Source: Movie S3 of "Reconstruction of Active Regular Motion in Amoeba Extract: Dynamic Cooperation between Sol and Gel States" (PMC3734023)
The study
The authors break up Amoeba proteus and spin the material to get two preparations: a clear cytosolic extract, rich in actin and poor in myosin, and an actomyosin fraction, rich in myosin with moderate actin. They put the two together, without living cells, to study the physical basis of amoeboid locomotion and of changes between fluid (sol) and gel states of cytoplasm.

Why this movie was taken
It is a second example of the basic experiment, separate from the one in Movie S2. About 1 µl of actomyosin fraction is injected into 10 µl of cytosolic extract on a cover glass, with 2 mM ATP in one or both, at room temperature. No inhibitor is mentioned for this movie. Single panel, dark-field microscopy with a CCD camera; no fluorescent marker is described, and brightness comes from scattered light. The paper describes the cytosolic extract as the clear region. Played at normal speed; frame interval and total time are not stated. Scale bar 1 mm.

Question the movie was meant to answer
What does the injected actomyosin fraction do over time in the surrounding extract, in shape, position and appearance?

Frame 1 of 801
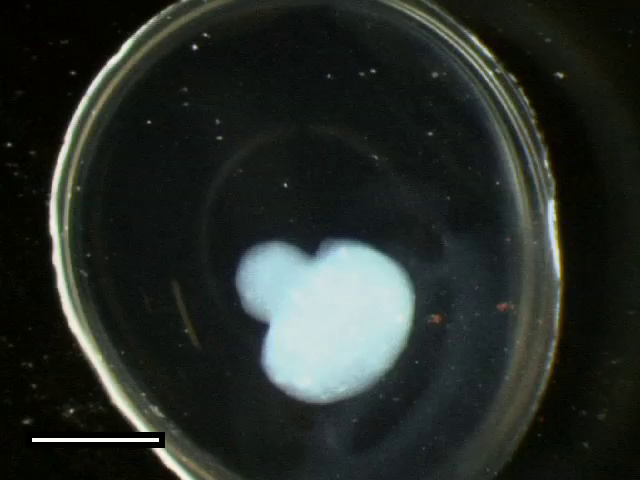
This is amoeba cytoplasm without the amoeba: no membrane, nucleus or living cell, only two fractions of *Amoeba proteus* brought back together. The clear cytosolic extract supplies abundant actin and little myosin, while the injected fraction concentrates myosin with moderate actin; 2 mM ATP fuels the motors. In the living cell, myosin pulls on a cross-linked actin gel in the cortex, and contraction, together with local gel-to-sol change, drives the streaming that fills pseudopods. The experiment asks how much of that behaviour, shape change, displacement and sol-gel conversion, comes from the actomyosin and cytosol alone.

At the start, the actomyosin fraction sits as a dense, strongly scattering mass, its main body a little over 1 mm across, inside a drop nearly 4 mm wide. The extract around it scatters almost no light, as expected if its actin is mostly not assembled into coarse networks. The mass keeps a well-defined border rather than dispersing, so it is probably already gel-like or cohesive. A smaller, rounded, less dense lobe projects from one side; it could be an early outflow or just the way the fraction left the pipette, and one frame cannot decide. Faint haze in the extract beside the mass may be material spilled during injection.

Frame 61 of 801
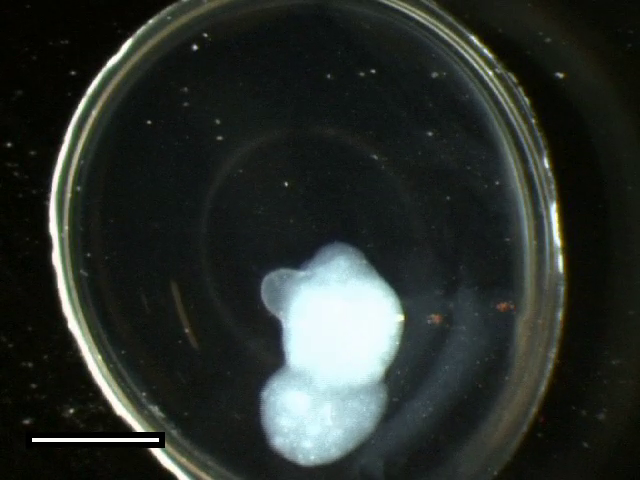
The actomyosin fraction is contracting and pushing out fluid lobes with no cell membrane to contain it. Its dense core shrinks from a little over 1 mm to about 0.9 mm across and scatters more strongly, as expected if myosin is pulling the actin network into a tighter gel. A faint dome first swells from the side facing the drop's centre. Then, after frame 41, the opposite side gives way and a broad, granular lobe pours out, almost as wide as the core by frame 61. That slow build-up and sudden release suggest contraction raises internal pressure until a weak spot in the border fails, much like a bleb or pseudopod.

The lobes keep sharp edges, so a gel skin probably forms where the expelled material meets the actin-rich extract. The original lobe shrinks and clears to a thin-rimmed pouch, perhaps as its network is drawn back into the core. These new lobes make early outflow a likelier origin for it than pipetting.

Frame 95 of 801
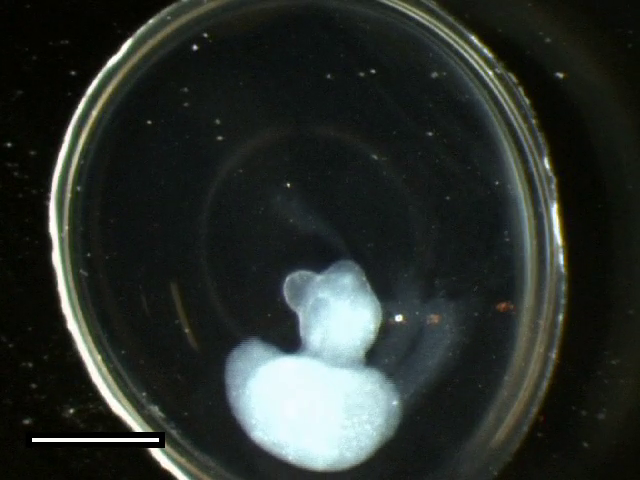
The actomyosin fraction is relocating by emptying its old body into its new lobe. The core narrows from about 0.9 to 0.6 mm and dims, while the lobe widens from about 0.9 to 1.3 mm and becomes the brighter compartment, with streaks in the neck between them marking the probable route. The dense core therefore could not all have been a tightly set gel, as I suggested; much of it was fluid enough to flow. A contracting gel rim probably squeezes that sol forward, like the shrinking tail of an amoeba. The old border does draw inward, carrying its thin-rimmed pouch along.

Filling is steady rather than sudden. From about frame 84 a paler bulge grows from the lobe's outer shoulder, so the new body is now making its own protrusion, probably where its rim is weak. A faint wisp also extends from the dome toward the drop's centre after frame 72, perhaps a small leak or material caught in flow.

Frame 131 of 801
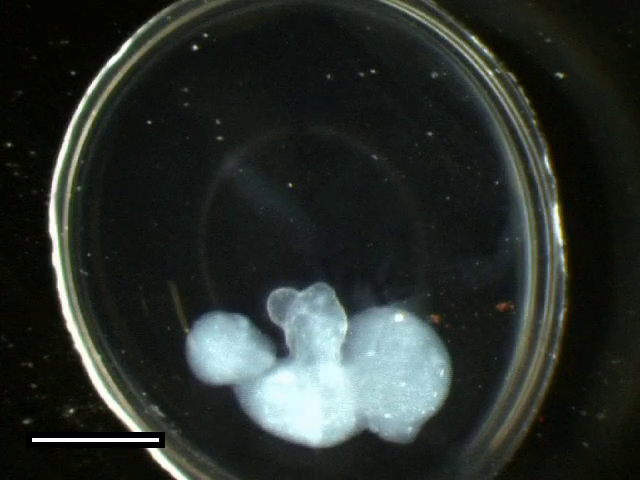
The body that formed from the first outflow is now emptying in its turn, into two lobes at once. The bulge on its outer shoulder swells into a ball about 0.65 mm across, while its base narrows to a tight neck. From about frame 101 the opposite shoulder gives way and inflates faster, reaching roughly 0.8 by 1 mm, with bright granules inside and a small knob on its far edge. Meanwhile the parent body dims and its far border draws inward by nearly 0.2 mm, as expected if a contracting gel rim squeezes sol through weak spots. The neck may be such a rim tightening around the outlet.

The original core keeps shrinking, to about 0.5 mm wide, and clears until its thin, scattering rim stands out, which supports a gel shell left around drained contents. The lobes are paler than their source, so they are probably thinner or diluted by extract; some swelling by uptake cannot be excluded. The wisp toward the drop's centre drifts away from the dome, so it looks like leaked material rather than a protrusion.

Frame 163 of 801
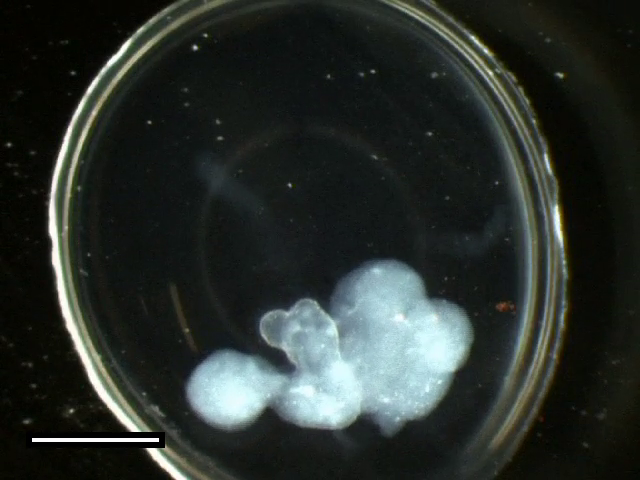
The actomyosin fraction is now in a third round of outflow: the larger lobe, itself filled from the earlier body, breaks out at two places. A dome rises on its side facing the drop's centre from about frame 142, advancing roughly 0.35 mm; a second, brighter bulge follows on the outer flank after frame 152. A bright granule travels about 0.5 mm from inside the lobe, past the old border, to just behind the dome's tip, farther than the front itself advances. Fluid therefore streamed through the border instead of the border merely stretching, and a faint scattering line left between lobe and dome from about frame 157 is probably the old gel rim. Repeated failure implies each new skin soon becomes contractile, probably as myosin engages actin there.

The parent body supplies material and shrinks from about 0.95 to 0.65 mm wide, though its brightest patches remain, probably as gel. The smaller ball brightens without clearly growing, and streaks cross its tapering neck near frame 142, so the neck has not sealed; the ball may be receiving denser material, contracting, or both. The original core clears further into a folded, bright-rimmed husk, like a spent gel shell.

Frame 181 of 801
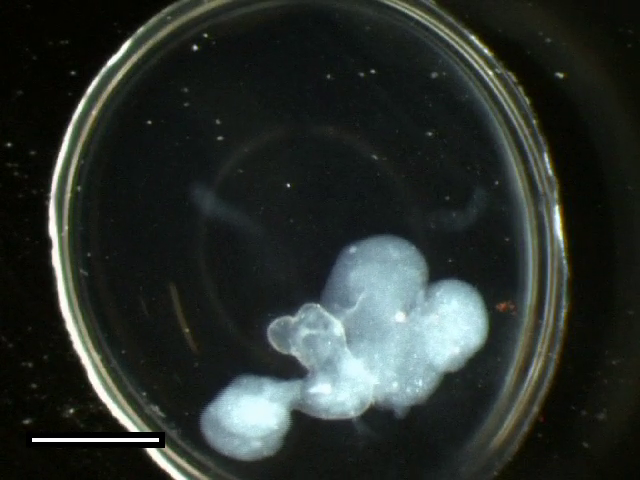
The third-round lobes keep filling while the bodies behind them are drained and drawn forward. The dome advances about 0.2 mm, now passing beside the drop's centre, and the outer bulge gains just over 0.1 mm, rounding up as a cleft deepens between them. The granule that rode into the dome leaves the tip, is carried about 0.25 mm outward to the dome's flank and slows there. Sol probably flows forward, spreads to the side and begins to set at the margin, as endoplasm turns to ectoplasm at an amoeba's front. The thin scattering line between dome and source lobe sharpens; it is probably a torn remnant of the old gel rim, which supports outflow through a breach.

The source lobe dims and its rear edge retracts about 0.1 mm. The parent body narrows to about 0.6 mm and acquires the sharp rim seen earlier on the spent core, so it is probably becoming a husk too.

The smaller ball is displaced about 0.2 mm and its neck thins, with little net growth. Its dense interior now lies inside a paler margin; the network may be contracting away from its skin, expressing fluid, though fresh local outflow is also possible.

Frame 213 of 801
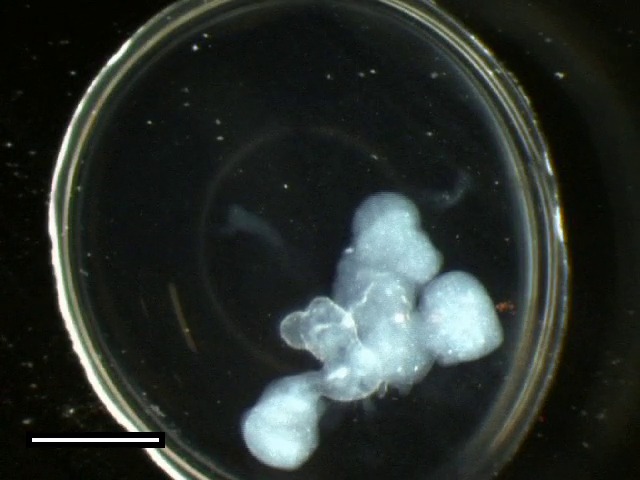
The dome has failed at its leading end and started a fourth round of outflow. A faint line crosses it from about frame 192, separating a fuller cap from the stem. After frame 202 the cap breaks out quickly as two knobs, one straight ahead and one facing the outer bulge; the total advance is about 0.3 mm, now away from the drop's centre. The granule carried to the dome's flank comes to rest there while the cap passes beyond it, so that flank has probably gelled, and the narrowing stem may be squeezing sol forward.

The source lobe develops a clearer scattering rim, the start of the husk state, and the parent's rear edge retracts about 0.15 mm. The outer bulge grows only slightly and flattens on its far side.

The smaller ball shifts about 0.3 mm, and its pale margin gives way to a filled lobe beyond a faint seam. That favours local outflow over network pulling off the skin. The central wisp drifts toward the mass too, so extract flow may be carrying the ball.

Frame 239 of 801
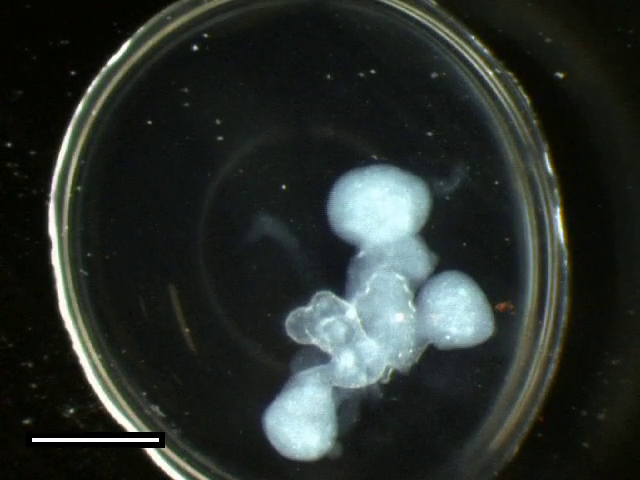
The dome's two knobs now compete, and the one farther from the outer bulge wins. It widens from about 0.5 to 0.8 mm and advances roughly 0.2 mm, and its granules fan outward from its base. From about frame 230 that base scatters strongly, through filling and perhaps overlap with the stem, while the stem and second knob dim and a waist tightens behind the winner. The stem has probably become a contractile gel tube, squeezing its sol through the widest breach; once one outlet yields, falling pressure would spare the other.

The outer bulge now drains backward. Granules inside it move toward its base from about frame 225, its visible area falls by roughly a quarter, and it dims without a new outflow of its own. Its contracting rim is therefore probably returning sol to the source lobe, from which it could feed the leading cap. The source lobe pales inside a sharper, crinkled rim, approaching the husk state.

The smaller ball moves about 0.15 mm toward the mass, by neck shortening or extract flow. A faint pouch appears beside its neck from about frame 235, probably a new weak spot giving way.

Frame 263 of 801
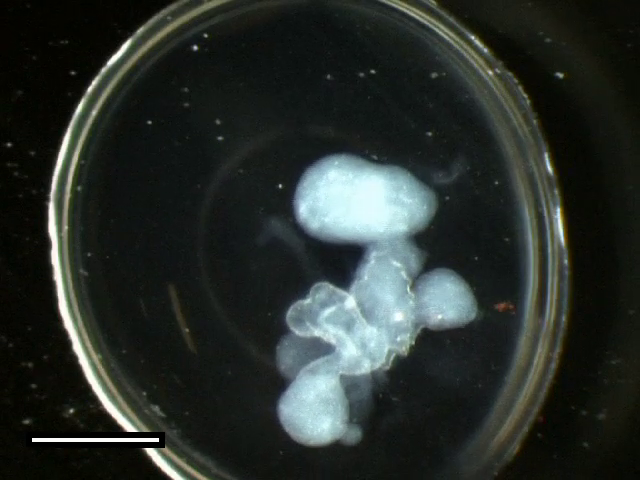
The leading cap has become the main reservoir, and the compartments behind it are draining into it. It widens steadily from about 0.8 to 1.1 mm, mostly on the flank away from the outer bulge, where its granules stream fastest, and strong scattering spreads through it from above the neck. A shallow saddle now separates its two ends, so its rim probably yields unevenly. The stem and losing knob narrow and dim, consistent with a contractile gel tube feeding the cap.

The outer bulge keeps emptying backward, shrinking from about 0.6 to 0.5 mm and dimming. Its granules converge on its base, some faster than its far rim retreats, so sol is flowing back toward the source lobe and not merely being compacted. A faint wisp at its far corner from about frame 255 is too small to account for the loss. Flow in a lobe can thus reverse, probably when another outlet offers less resistance. The source lobe's rim crinkles further, as expected of a gel shell losing contents.

The smaller ball acts more independently, contracting slightly and shifting about 0.15 mm toward the mass. Pale pouches enlarge on both sides of its neck, and a small knob grows at its far edge, probably as several weak spots yield.

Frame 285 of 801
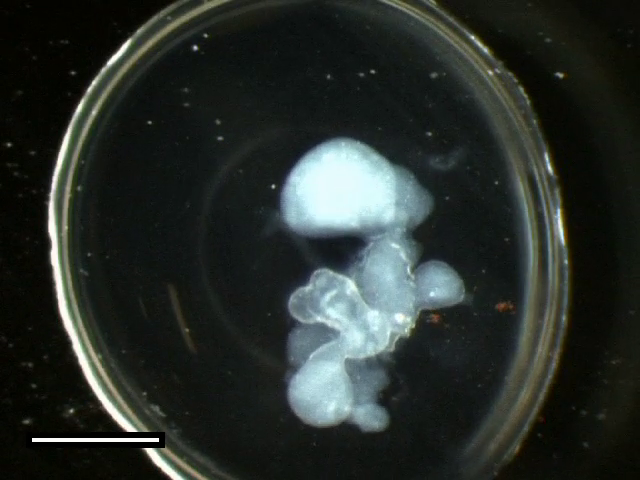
The leading cap has stopped filling evenly: its end nearer the drop's centre now takes in material while the opposite end is emptied. From about frame 270 the opposite end dims, and by frame 285 a sharp boundary separates it from the densely scattering, rounded end, which has swollen to almost 0.9 mm across. That boundary is probably a gel rim breached on one side, with contraction moving sol across it, so the competition seen between the two knobs is repeated within the winner. Clearer gel overlying denser material could also contribute.

The compartments behind keep shrinking. The outer bulge's rear edge retracts about 0.15 mm, uncovering debris it had lain over, so its shrinkage is genuine. The parent's rear rim and the source lobe's rim both move just over 0.1 mm past a mark fixed on the glass, but the original husk shifts almost as far the same way without changing shape. Much of this movement is therefore the spent shells being drawn toward the cap together, perhaps by shortening of the stem, with only a little local contraction.

The smaller ball contracts to about 0.5 mm as its far-edge knob enlarges to nearly 0.3 mm, probably fed by the ball.

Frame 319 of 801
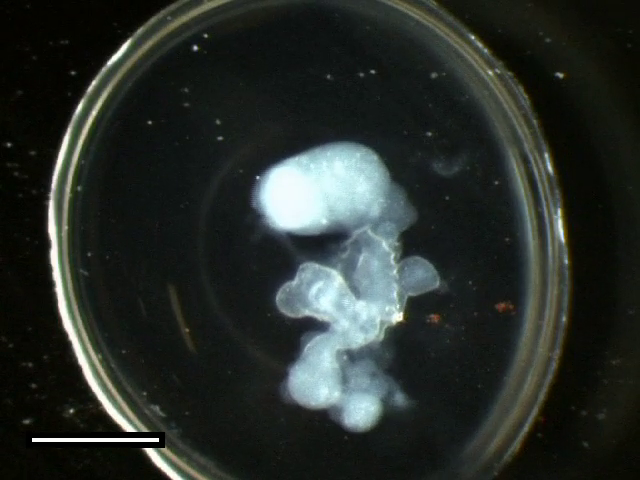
The leading cap has started another outflow at its end nearest the drop's centre. That end bulges from about frame 296. By frame 302 a seam sets off a new rounded lobe, roughly 0.5 mm across, and the rest of the cap dims as the lobe grows. The front advances about 0.2 mm, pushing a nearby speck ahead of it, so the border really displaces extract. The lobe's zone scatters most strongly in the assembly, yet its free margin, visible beyond the cap's outline late in the interval, is pale. The new lobe probably lies above or below the cap's end, so that their scattering adds up; its own contents need not be denser than the cap's. The cap's opposite end pales and draws in about 0.1 mm, consistent with continued squeezing forward.

The outer bulge narrows and its far edge retreats nearly 0.2 mm. Because the original husk also shifts about 0.1 mm the same way, part of that is probably passive displacement.

The smaller ball shrinks to about 0.4 mm while its far-edge knob rounds up and brightens, supporting transfer between them. A faint tapered wisp emerges beside the knob late, probably a new weak spot or leak.

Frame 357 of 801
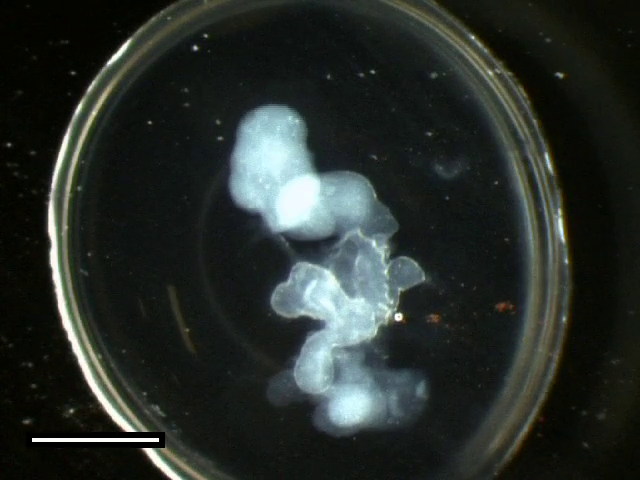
The leading cap is draining through its newest breach into a fresh body, so the actomyosin fraction takes another step. A pale lobe emerges beyond the cap's end at about frame 325, rounds up by about frame 338, then turns and elongates until it is roughly 0.6 by 0.8 mm. A slight waist near its tip suggests its own skin is already yielding. Meanwhile the cap dims, its far side draws in about 0.2 mm and a thin scattering rim emerges there, as expected if contracting gel squeezes sol forward and leaves a husk.

The brightest zone shrinks to a sharp-edged wedge exactly where cap and new body overlap, which confirms that its brightness came from stacked material and not from denser sol.

At the opposite end of the assembly, a ball shrinks from about 0.4 to 0.3 mm and clears to a rimmed shell while pale lobes spread nearby on both sides. Contraction still drives outflow at two ends, perhaps independently; the older husks between them change little.

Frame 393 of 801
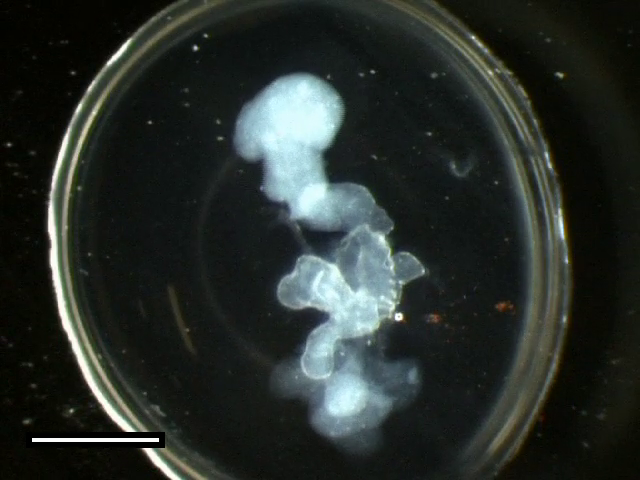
The skin of the newest body has yielded at its tip, and the actomyosin fraction is taking another step. The region beyond the waist I noted last time swells from about 0.5 to 0.8 mm across and advances about 0.25 mm, now away from the drop's centre. The body behind it narrows to a stem about 0.5 mm wide, as expected if its rim has become contractile and squeezes sol forward.

The head inflates fairly evenly until about frame 369, then divides its growth: one paler shoulder sags back beside the stem while the other side fills most densely. Its skin probably yields unevenly, although overlap could exaggerate the contrast. The old cap thins from about 0.5 to 0.4 mm, so it may still be contributing sol.

At the opposite end, the rimmed shell shifts about 0.1 mm toward the husks, while a pale lobe extends a similar distance outward from beneath the bright ball. Contraction within the assembly could pull its parts together while expelling fluid there, but extract flow may help.

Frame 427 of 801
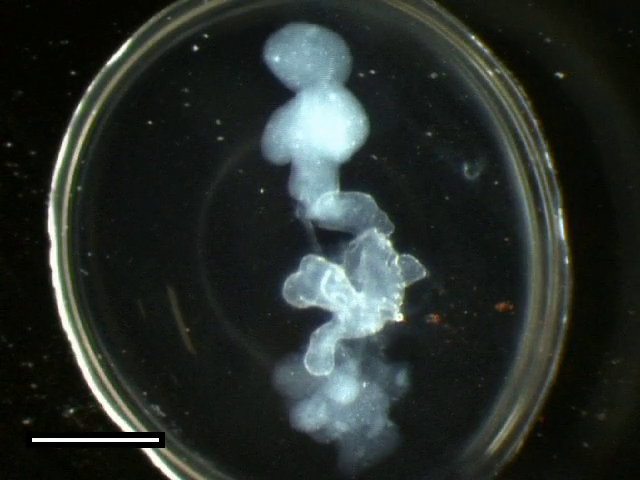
The head has breached its own skin, and the actomyosin fraction takes another step, toward the drop's edge. The failure begins small, with a narrow nub at the head's tip by frame 404. It enlarges slowly until about frame 410, then inflates abruptly and keeps filling to about 0.7 by 0.5 mm, adding nearly 0.4 mm of reach. A small breach probably resists flow until its edges yield, after which stored pressure empties quickly. The new lobe is paler than the head, so its contents are probably thinner or diluted.

Behind it, the stem narrows from about 0.5 to 0.4 mm and the old cap's rim sharpens toward the husk state, consistent with continued squeezing. Head and stem swing sideways by about 0.2 mm, mostly before the lobe inflates, leaving a stationary speck beside the stem; uneven stem contraction could cause this, with some passive drift.

At the opposite end, the bright ball shrinks to about 0.2 mm as pale lobes multiply around it, suggesting it is draining through several weak spots.

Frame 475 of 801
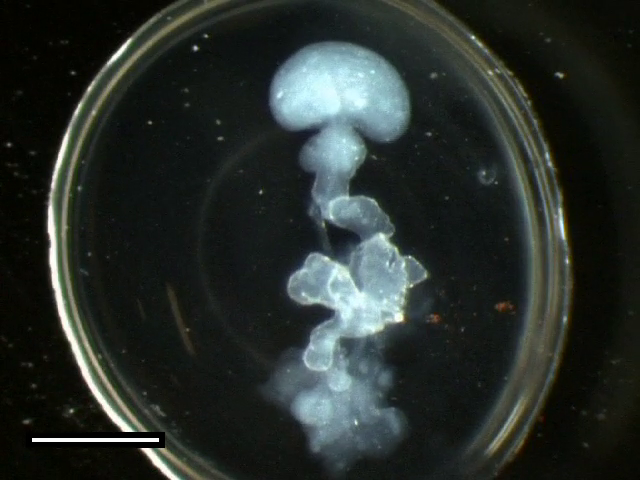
The newest lobe is becoming the main body as the head and stem contract and empty into it. It widens steadily from about 0.7 to 1.1 mm and scatters more strongly, while the head dims and shrinks from about 0.8 to 0.5 mm and the stem narrows to 0.3 mm. Its early paleness therefore probably reflected a shallow or still-filling lobe rather than lasting dilution.

Filling no longer means advance: the front retreats about 0.15 mm from the drop's edge. Head and stem together shorten by about 0.25 mm, so their contracting gel probably pulls the lobe back even as it squeezes sol in; resistance near the drop's edge could also favour sideways growth. Late in the interval, one shoulder, on the same side as the old outer bulge, sags back beside the head, and a seam appears within the lobe, probably a gelled rim yielding unevenly or a fold. A drifting particle beyond that flank moves outward, consistent with displaced extract.

The stem's rim sharpens as it nears the husk state. At the opposite end, pale lobes rearrange and haze spreads, with little net outflow.

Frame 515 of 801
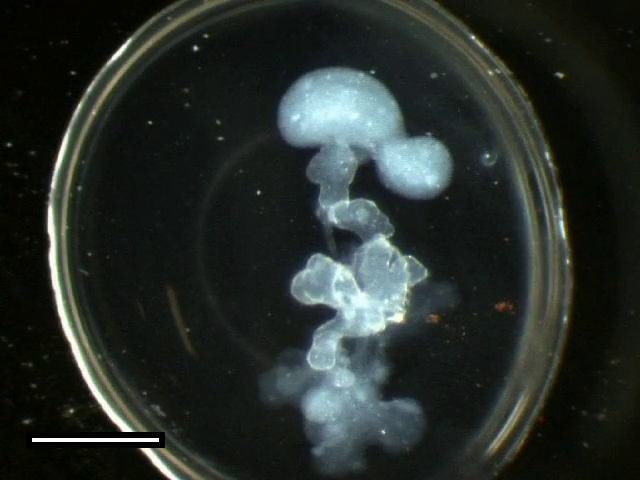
The main lobe has breached at its sagging shoulder, and the actomyosin fraction is moving on sideways, no longer toward the nearest drop edge. The shoulder first draws out and tapers, a small ball breaks from its tip by frame 495, and that ball then inflates quickly to about 0.6 by 0.5 mm, swinging outward on a narrow neck. The taper was probably a gelling rim narrowing the outlet until the tip yielded. A particle beyond the ball shifts about 0.1 mm toward the drop edge mainly as it inflates, consistent with displaced extract.

The source lobe narrows from about 1.1 to 0.95 mm and its front retreats another 0.2 mm, partly because the head behind it shortens. From about frame 511 a pale patch swells from its underside, between the head and the ball's neck, so its skin is probably failing at a second place. The head dims into a sharper-rimmed sac, so it is probably nearly drained. The seam I took for a possible gelled rim vanishes early, making a transient fold likelier.

At the opposite end, one pale lobe rounds up outward by about 0.15 mm, and a faint pouch grows from the old husks' flank, so weak outflow continues there.

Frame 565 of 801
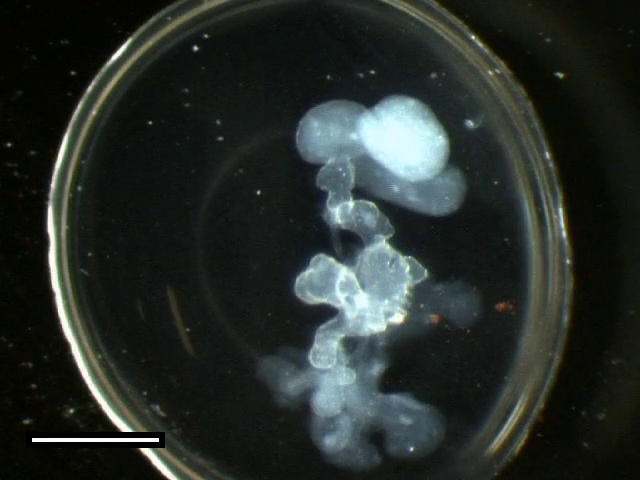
The main lobe drains into its side ball and through a second breach beneath itself. The ball grows from about 0.6 to 0.7 mm while swinging about 0.2 mm back against its source, mostly before frame 540. The source lobe dims, draws in on all visible sides and retreats another 0.25 mm from the nearest drop edge, so its contracting rim probably squeezes sol sideways while the neck shortens. The ball scatters far more strongly, even at its free margin; it has probably received dense material, with overlap exaggerating this.

The pale patch on the source lobe's underside becomes a lobe, reaches beneath the ball by about frame 525, extends steadily to about 0.8 mm and passes the ball by frame 548. Because it started beside the head, clear of the ball's neck, the source lobe is its likelier origin. Granules inside the pale lobe move outward from its base, so it is being fed by flow. A nearby particle drifts with the ball, so extract flow may assist its swing.

The head narrows toward a husk. At the opposite end, the rounded lobe and husk-flank pouch each extend nearly 0.2 mm, indicating stronger outflow than before.

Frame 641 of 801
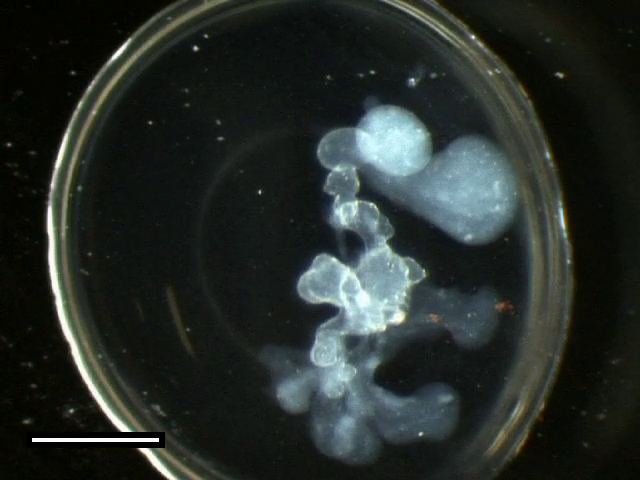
The pale lobe has become the main reservoir as the compartments behind it empty. Its front advances steadily by about 0.4 mm, almost to the drop's edge, and it widens from about 0.4 to 0.8 mm while scattering more strongly. Granules stream outward along its tapered base, covering 0.2–0.3 mm in 16 frames before slowing as they spread through the head, so sol enters through a narrow, probably gelled outlet and widens where the skin still yields.

The side ball shrinks from about 0.7 to 0.6 mm and dims, most clearly after frame 603. Compaction alone should brighten it, and granules inside creep toward its base, so it probably feeds the lobe by reversed flow through the shared neck. The old source lobe also shrinks to about 0.3 mm, gains a scattering rim and has granules moving toward the same base, so it contributes too.

A particle is swept about 0.6 mm along the drop's margin past the ball, consistent with displaced extract flowing back. From about frame 616, a faint pouch appears on the ball's outer side, perhaps a new weak spot or leak. At the opposite end, the husk-flank pouch and a pale lobe each extend 0.1–0.15 mm.

